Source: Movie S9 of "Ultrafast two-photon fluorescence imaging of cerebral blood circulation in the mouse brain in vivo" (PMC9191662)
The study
The authors use a very fast two-photon microscope to film blood flow in cortical vessels of head-fixed wild-type mice (C57BL/6J), awake unless stated otherwise, through a cranial window, and measure how red blood cells move.

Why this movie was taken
It shows flow mapping in large vessels where many cells travel side by side, here a venous junction. Right panel: raw image; blood plasma is bright (injected dextran-conjugated dye, FITC or Rhodamine B; which one is not stated here) and unlabelled red blood cells are dark. Left panel: velocity map calculated from the images by SIFT flow; colour gives speed in mm/s (colour bar), black arrows give direction and, by length, speed. Values outside a hand-drawn vessel outline are set to zero. Imaged at 1,000 frames per second; the printed clock runs from 0.000 to 0.950 s, and about half the movie frames are repeats. Field of view stated as 50 µm × 80 µm; the displayed proportions do not match exactly, and there is no scale bar. Identified mainly from the file number.

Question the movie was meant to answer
How do the speed and direction of blood flow vary across the vessels of a venous junction and over time?

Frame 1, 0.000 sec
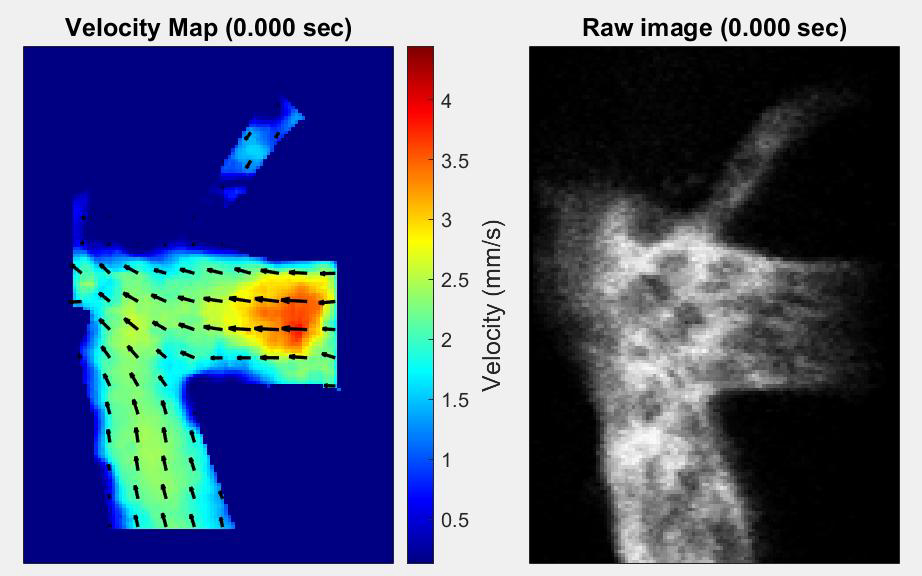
Venules on the mouse cortex collect deoxygenated blood from capillary beds and merge, so each junction must combine streams arriving at different speeds and angles. Low residual pressure drives the flow, with the heartbeat damped, though not necessarily abolished, by the capillaries upstream. Labelled plasma outlines the unlabelled red blood cells as dark gaps, several abreast, so the cells act as tracers of speed across the whole lumen. The experiment asks how that speed varies between branches, from wall to centre, and over about a second.

At the start, two large tributaries, one from the right and one from below, already carry brisk flow that converges on a shared outlet. The right branch is faster, about 3.5 mm/s at its core against roughly 2.3 mm/s in the lower one. Cells slow toward the walls, as expected where viscous drag holds blood at the endothelium. The streams turn toward each other without visible reversal, and the right stream slows to about 2 mm/s as it enters the junction, probably because the lumen widens there. A thin side branch also feeds the junction; its cells travel at about 1.8 mm/s, although the map gives only 1–1.5. The map pools about 50 ms of motion, so brief accelerations will look weaker than they are. The merged outflow fades as it probably leaves the focal plane, and its mapped speed underestimates the cells, which move there at about 2 mm/s.

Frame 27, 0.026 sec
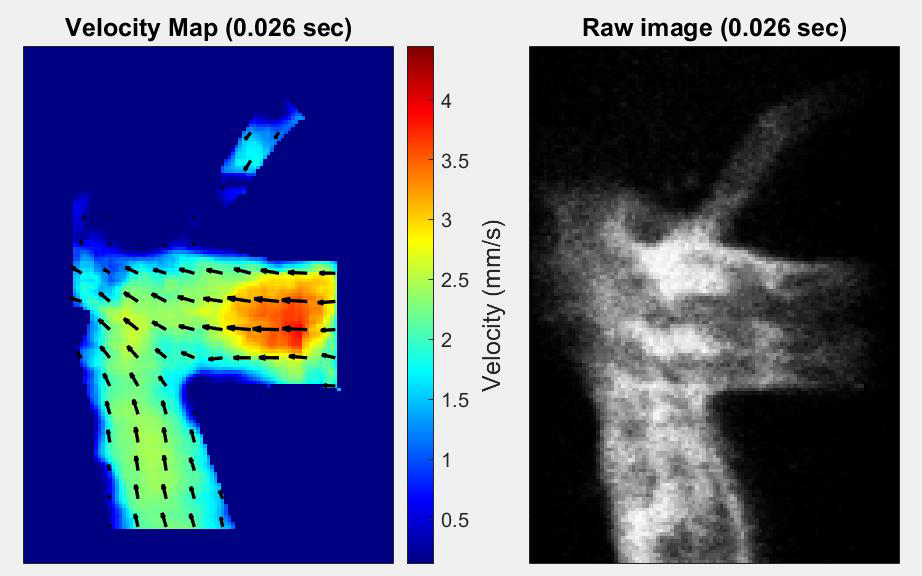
All three inlets accelerate together while the blood in the junction is replaced. Over 26 ms, cells followed from frame to frame quicken from about 3.75 to 3.9 mm/s in the right core, 2.2 to 2.3 in the lower tributary and 1.7 to 1.9 in the side branch, and blood entering the junction and nearing the outlet speeds up with them. A simultaneous rise in separate branches points to a pressure change that reaches all of them, possibly the upstroke of a pulse, but one rise cannot establish a rhythm. The map shows the rise only faintly because it pools about 50 ms, and its slowing at the blurred outflow corner is not followed by the cells, so tracking probably fails there. At these speeds cells cross most of the field in this time, so mostly new red cells now follow the same converging paths.

The cell supply is less even than the speed. In the last few milliseconds the right tributary delivers plasma-rich patches, which move into the junction with darker, cell-rich blood between them. Upstream branches probably supply blood with different cell content, incompletely mixed in this viscous flow. A thin plasma rim along the lower tributary's inner wall fits a cell-poor layer beside the endothelium.

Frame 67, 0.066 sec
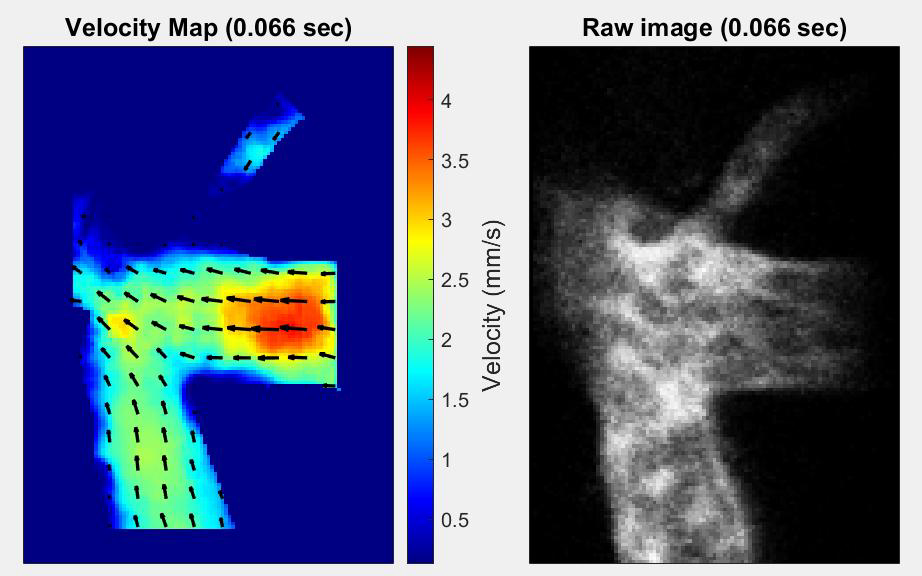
The shared acceleration reaches a crest and begins to ease. Near 0.04–0.06 s cells peak at about 4.0 mm/s in the right core, 2.3 in the lower tributary and 1.9 in the side branch, and blood entering the junction rises from about 2.3 to 2.5; by 0.066 s the large streams are slowing again. All branches crest within about 20 ms of one another, which fits a pressure pulse reaching the whole junction better than a change in one tributary. The map makes the event look confined to the right core, because the lower branch's rise is only about 0.1 mm/s and is further blunted by averaging. A patch near the outer wall also quickens to about 2.5 mm/s and fades with the crest, so it follows the inflow and needs no special squeeze at the outlet.

The lower tributary also delivers plasma-rich blood: a parcel in its upper part at 0.062 s reaches the inner corner by 0.066 s, so uneven cell supply is not peculiar to the right branch. A round dark cell about 5 µm wide appears briefly at 0.052 s, probably a red cell seen face-on, though a leukocyte is possible.

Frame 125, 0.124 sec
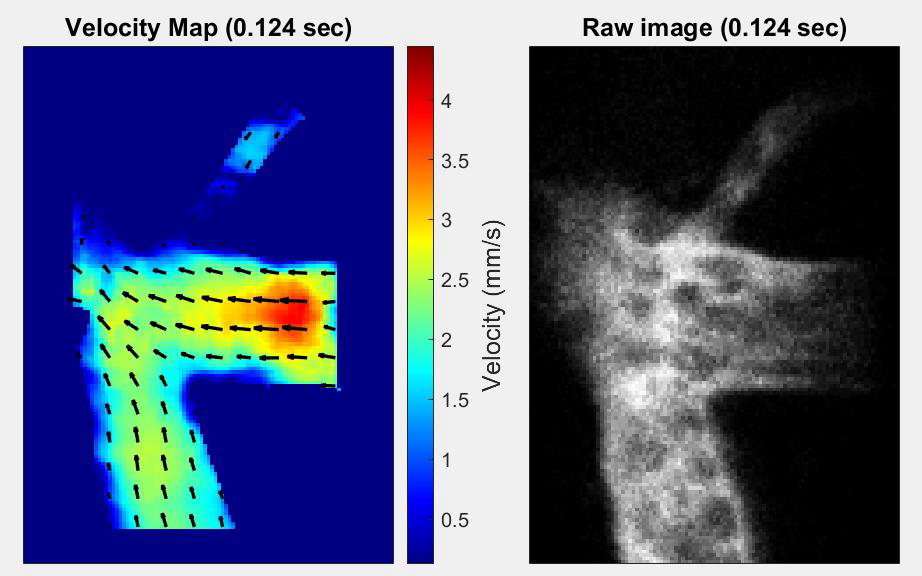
The junction keeps its flow direction as all the large streams slow together and then speed up again. Cells in the right core fall to about 3.6 mm/s near 0.09 s and regain 4.0 by 0.12 s; the lower tributary dips to 2.2 and returns to 2.3, and blood entering the junction goes from about 2.25 to 2.4. Both ends of the right tributary change in step, as incompressible blood in a lumen of steady width requires. The map instead shows its core shrinking while the entry quickens, probably because averaging and cell contrast distort it. This second upstroke follows the first by roughly 80 ms, close to one beat of a mouse heart, so a pulse passing into these venules now looks likely.

The fast patch by the outer wall fades with the dip, again following the inflow. Cell supply stays uneven: a plasma-rich stretch fills the upper part of the lower tributary at 0.096 s, then distinct round cells about 5 µm wide follow. Their abundance makes red cells the likelier identity for the earlier round cell.

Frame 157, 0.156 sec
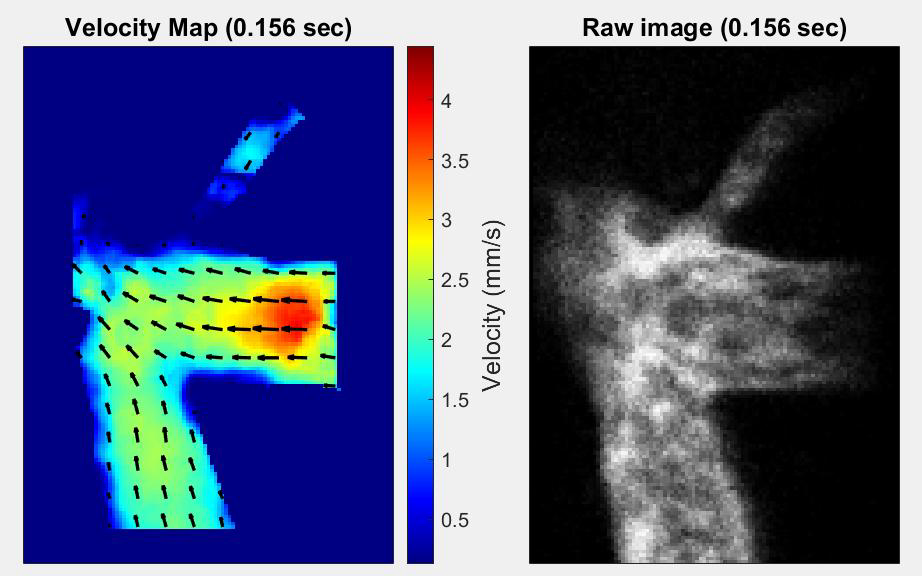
Inflow passes a second shared crest and eases while the cell supply keeps changing. Near 0.13 s cells reach about 4.05 mm/s in the right core and 2.3 in the lower tributary, then slow to roughly 3.9 and 2.2 by 0.156 s. The crest comes about 80 ms after the first, as expected of a heartbeat. The map changes much less because it averages over about half that interval, which hides most of a beat.

At 0.140 s an oblique plasma-rich band runs from the inner corner into the junction, roughly along the line where the streams meet. At these sizes and speeds viscosity dominates, so the streams probably run side by side, and the cell-poor layers from both inner walls can join into such a seam. The band is intermittent, as a cell-rich strip crosses the same area at 0.152 s.

A plasma slug beside the lower tributary's outer wall at 0.144 s probably reappears in the junction 8 ms later, about 18 µm on, consistent with the mapped speed.

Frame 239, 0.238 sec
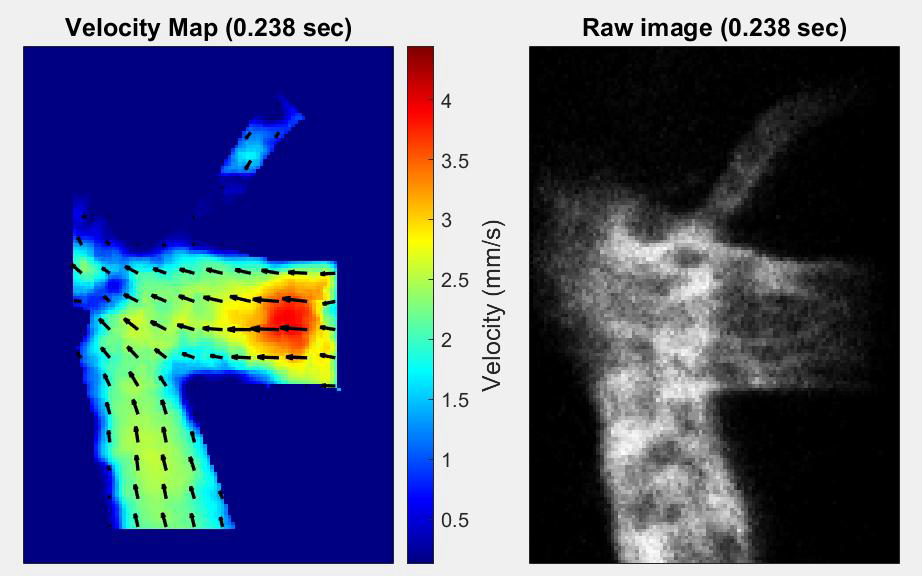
A third pulse now passes through every inlet, so the rhythm is shared by the whole junction. From a trough near 0.18 s to a crest near 0.215–0.23 s, cells quicken from about 3.7 to 4.2 mm/s in the right core, 2.2 to 2.4 in the lower tributary and 1.75 to 2.0 in the side branch, then ease by 0.238 s. Crests near 0.05, 0.13 and 0.22 s are about 80–90 ms apart, close to 12 per second, within the 9–13 Hz band used for cardiac pulsation in awake mice (PMC12822393). A heartbeat surviving the capillaries is therefore the best explanation, although no pulse was recorded here.

The map shows a near-zero pocket at the outflow corner by 0.238 s, but cells near it still travel at about 2.4 mm/s, so tracking has failed in the blur.

The oblique plasma-rich seam from the inner corner returns at 0.170 and 0.212 s, supporting recurrent side-by-side streaming. By 0.238 s, plasma-rich blood spans the mouth of the right tributary, with darker, probably more cell-rich blood behind it. Cell supply thus still varies far more than speed.

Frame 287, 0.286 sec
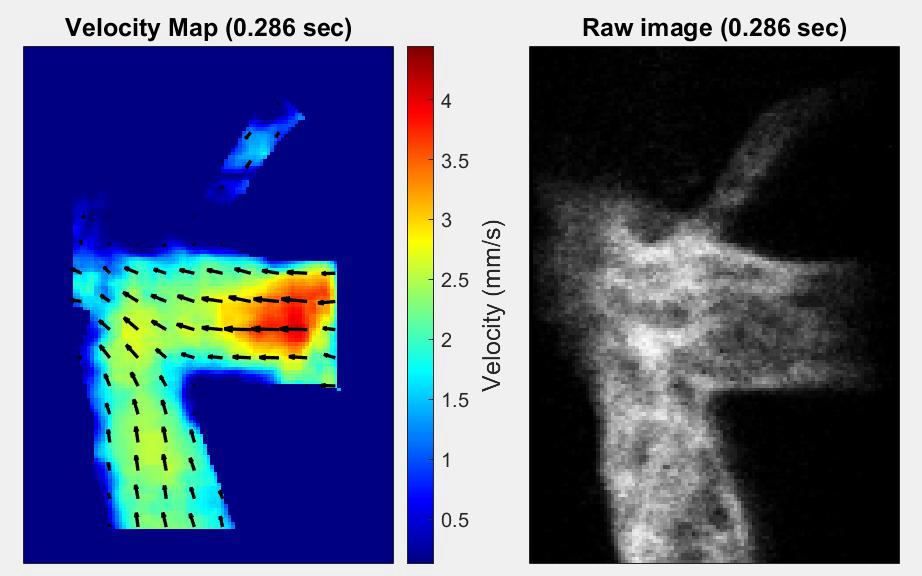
All the inlets slow together and then begin the next upstroke. Near 0.26 s cells drop to about 3.7 mm/s in the right core, 2.3 in the lower tributary and 2.2 at the junction entry; by 0.286 s they regain about 3.95, 2.4 and 2.5, and the side branch also recovers after a dip to about 1.8. The right core's widening on the map is therefore part of the shared beat, not extra supply to that branch alone. The map does lower the lower tributary by almost 0.2 mm/s at 0.262 s in one abrupt step, more than its cells change, so part of that is a tracking fault. The near-zero pocket at the outflow disappears by about 0.262 s without any surge nearby, again as a tracking failure would.

Plasma-rich blood keeps returning to the line where the streams meet: an oblique band at 0.262 s, then compact patches at nearly the same site at 0.278 and 0.286 s. Blood there should move nearly 20 µm in 8 ms, so these are probably successive plasma parcels, not one trapped parcel. By 0.286 s, plasma also lines both walls of the right tributary around a darker core, consistent with red cells concentrating in the faster centre.

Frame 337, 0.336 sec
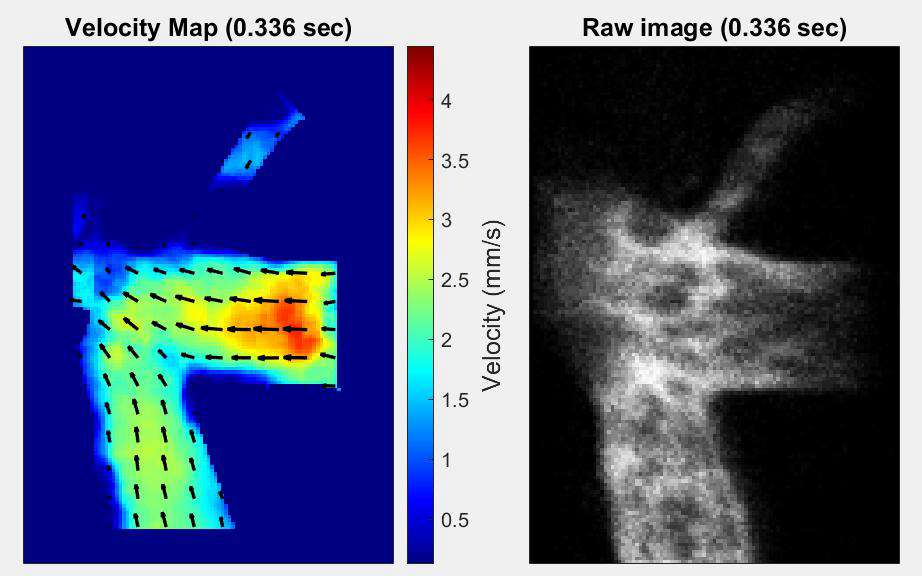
A fourth shared pulse crests and ebbs while the junction keeps converging. Near 0.30 s cells peak at about 4.2 mm/s in the right core, 2.4 in the lower tributary and 2.1 in the side branch, then by 0.336 s slow to roughly 3.95, 2.3 and 1.9. The crest follows the last by about 80–90 ms, so the slowdown is the falling phase of a beat and not a local change in the right branch. Blood in the junction crests slightly later, near 0.32 s, at about 2.6 mm/s. A slow pocket returns on the map in the poorly focused outflow, yet cells beside it still move at about 2.2 mm/s, so tracking has failed there.

Plasma-rich blood crosses the meeting line repeatedly, and a bright patch reappears beside the inner corner at 0.336 s. At 0.320 s thin dark streaks extend from that corner along the local flow direction; these are probably red cells seen edge-on, aligned by shear between the streams. Plasma also stays prominent at the wall where the side branch joins, while cells elsewhere are replaced. This fits a slow, cell-poor wall layer, perhaps fed by plasma-rich side-branch blood, though better focus there could contribute.

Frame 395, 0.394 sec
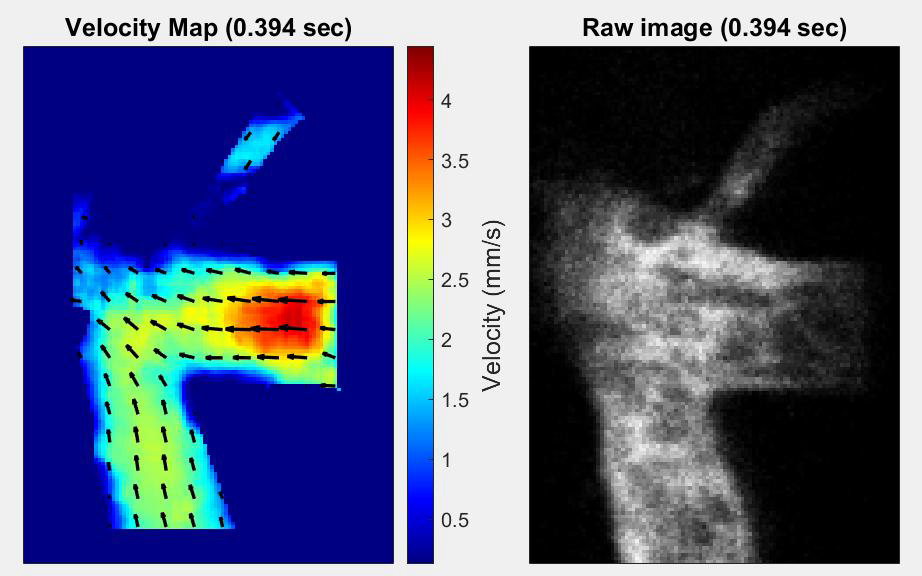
The fifth shared pulse lifts every inlet. From a trough near 0.35 s to a crest near 0.39 s, cells quicken from about 3.8 to 4.3 mm/s in the right core, 2.3 to 2.4 in the lower tributary and 1.7 to 1.9 in the side branch. Blood entering the junction follows, from about 2.35 to 2.7, as a real rise in inflow requires. The lower branch gains least, so on the averaged map it looks steady, but its crest coincides with the others. The slow outflow pocket partly recovers on the map.

By 0.376 s, a bent plasma-rich band runs from the lower tributary's inner side past the corner, and by 0.394 s it has gone, again fitting a transient seam between streams. Plasma also thickens along the right tributary's side-branch wall, above thin, flow-aligned dark streaks that are probably stretched or edge-on red cells. Because this layer extends upstream of the side branch's mouth, the right tributary must supply at least part of it, so side-branch blood alone cannot explain it.

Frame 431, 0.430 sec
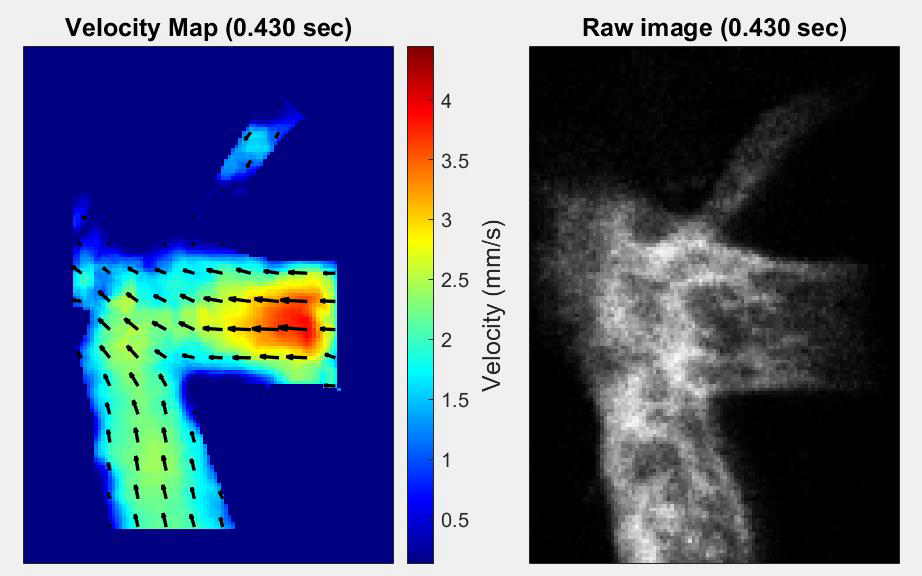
Every inlet now slows on the falling side of the beat. Between about 0.394 and 0.43 s cells fall from about 4.2 to 3.8 mm/s in the right core, 2.4 to 2.2 in the lower tributary and 1.9 to 1.7 in the side branch, and blood entering the junction drops from about 2.6 to 2.3. Both ends of the right stream slow together, so this is a real loss of inflow. Successive crests so far are about 80–90 ms apart, which makes a damped heartbeat much likelier than independent changes upstream.

The plasma layer where the side branch joins stays thick until about 0.412 s, then thins markedly by 0.430 s. Fixed focus alone cannot explain that, so its cell content probably varies. At 0.406 s a narrow plasma seam again runs obliquely from the inner corner; by 0.430 s plasma spans the right tributary's mouth, with darker, probably cell-rich blood behind it.

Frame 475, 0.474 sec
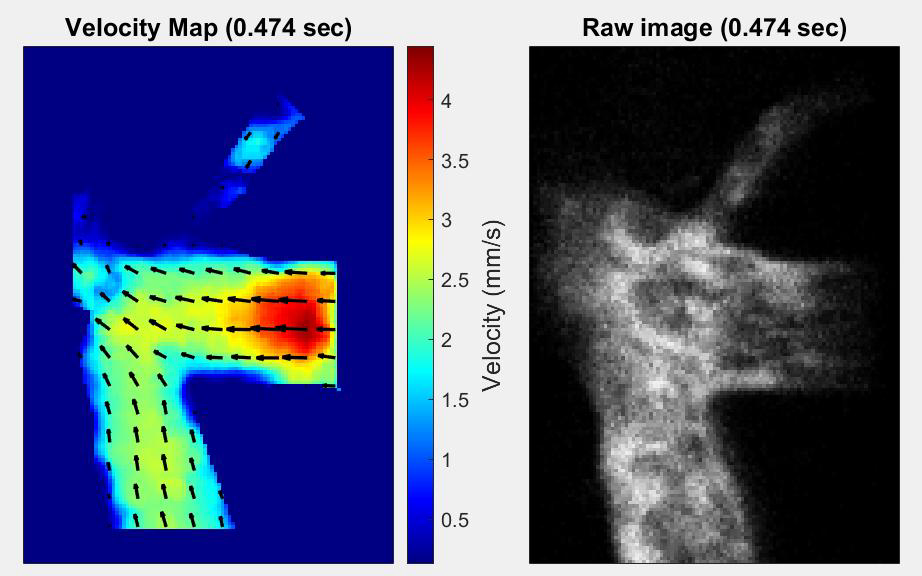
All three inlets speed up together as the sixth pulse arrives. Over these 44 ms cells gain about 10–15% in each: from about 3.8 to 4.1 mm/s in the right core, 2.2 to 2.4 in the lower tributary and 1.7 to 1.95 in the side branch. Blood entering the junction quickens too, from about 2.3 to 2.6, so both ends rise as a true increase in inflow requires. The map shows its largest right core so far, near 4.2 mm/s, but cells there reached similar speeds on earlier crests, so this beat is not exceptional. The fractional rise is similar across vessels of different size, as a pressure pulse common to them would produce. A slow pocket at the blurred outflow again reflects poor tracking.

By 0.474 s, plasma encircles a dark area about 9 µm wide in the junction, probably several red cells travelling together. A plasma strip also lines the right tributary's wall beside the inner corner, consistent with a cell-poor layer that feeds the seam between streams.

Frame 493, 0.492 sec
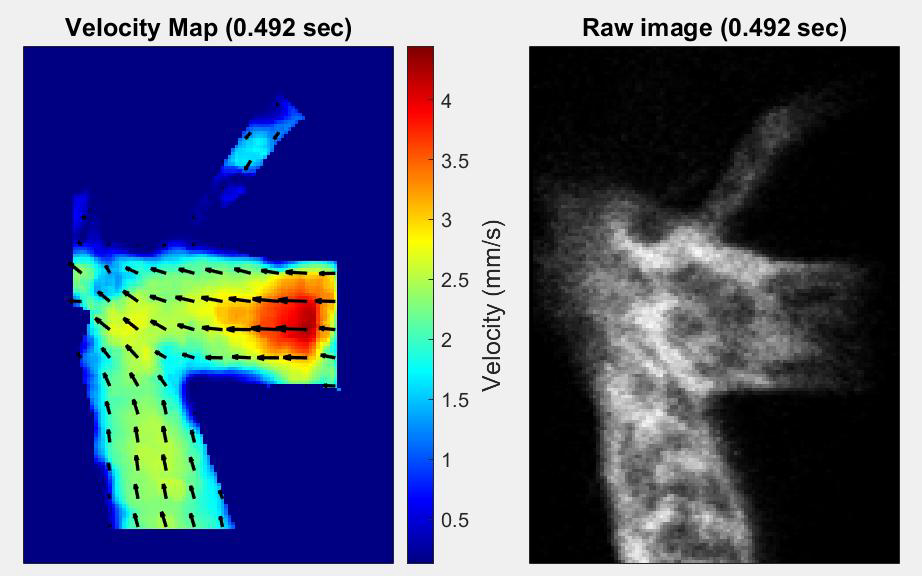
The shared rise passes its crest and starts to fall. Near 0.475 s cells peak at about 4.1 mm/s in the right core and 2.4 in the lower tributary; by 0.492 s they have eased slightly, while the side branch drops from about 1.95 to 1.75. The crest comes about 85 ms after the one near 0.39 s, keeping the cadence of the earlier beats and supporting a heartbeat that survives the capillaries.

A plasma-rich parcel lies across the top of the lower tributary at 0.480 s and probably reappears in the junction 4 ms later, some 7–8 µm on. That is about 2 mm/s, close to the map. By 0.492 s a sharp plasma seam again extends obliquely from the inner corner, with a round cell about 5 µm wide on its right-tributary side, supporting streams that run side by side. In the lower tributary, plasma gaps between cells now appear arched, bowing downstream, as expected if the centre outruns blood slowed at the walls.

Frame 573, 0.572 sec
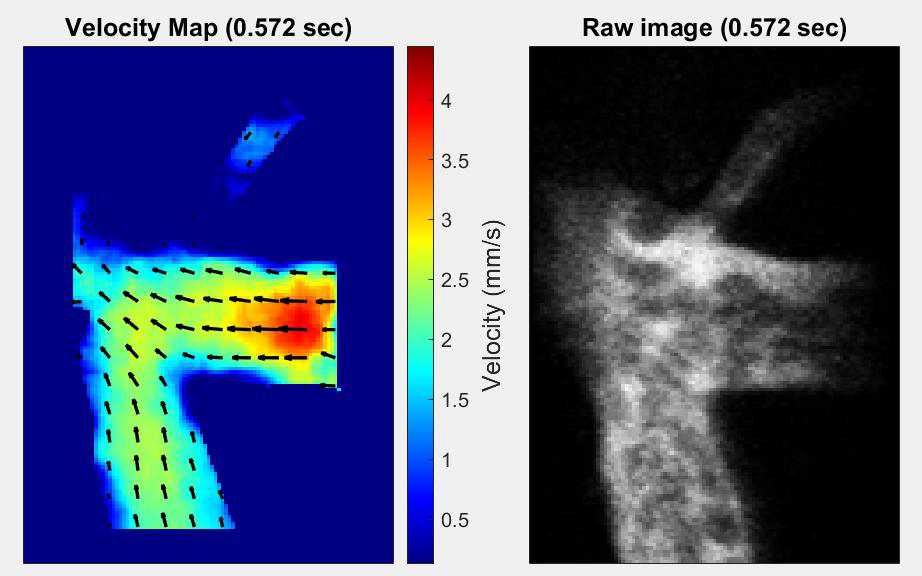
Inflow falls from its crest, then a weaker seventh pulse passes. Cells in the right core drop to about 3.8 mm/s near 0.52 s, return to 4.05 by 0.55–0.56 s and ease again; the lower tributary goes from about 2.25 to 2.4 and back toward 2.3. The crest keeps the roughly 85 ms cadence even though it is small. The side branch does not slow as the map suggests: its cells travel at about 2.2 mm/s by 0.56–0.57 s. The branch is then dim and crowded with cells, which leaves little plasma contrast to track, so the mapped fall is a tracking failure.

Plasma gathers thickly along the inner-corner seam at 0.520 s, breaks into flow-aligned streaks by 0.532 s and forms a band again at 0.560 s, so cell-poor blood probably arrives there in successive parcels. Plasma also thickens at the side-branch wall by 0.572 s, reversing its earlier thinning.

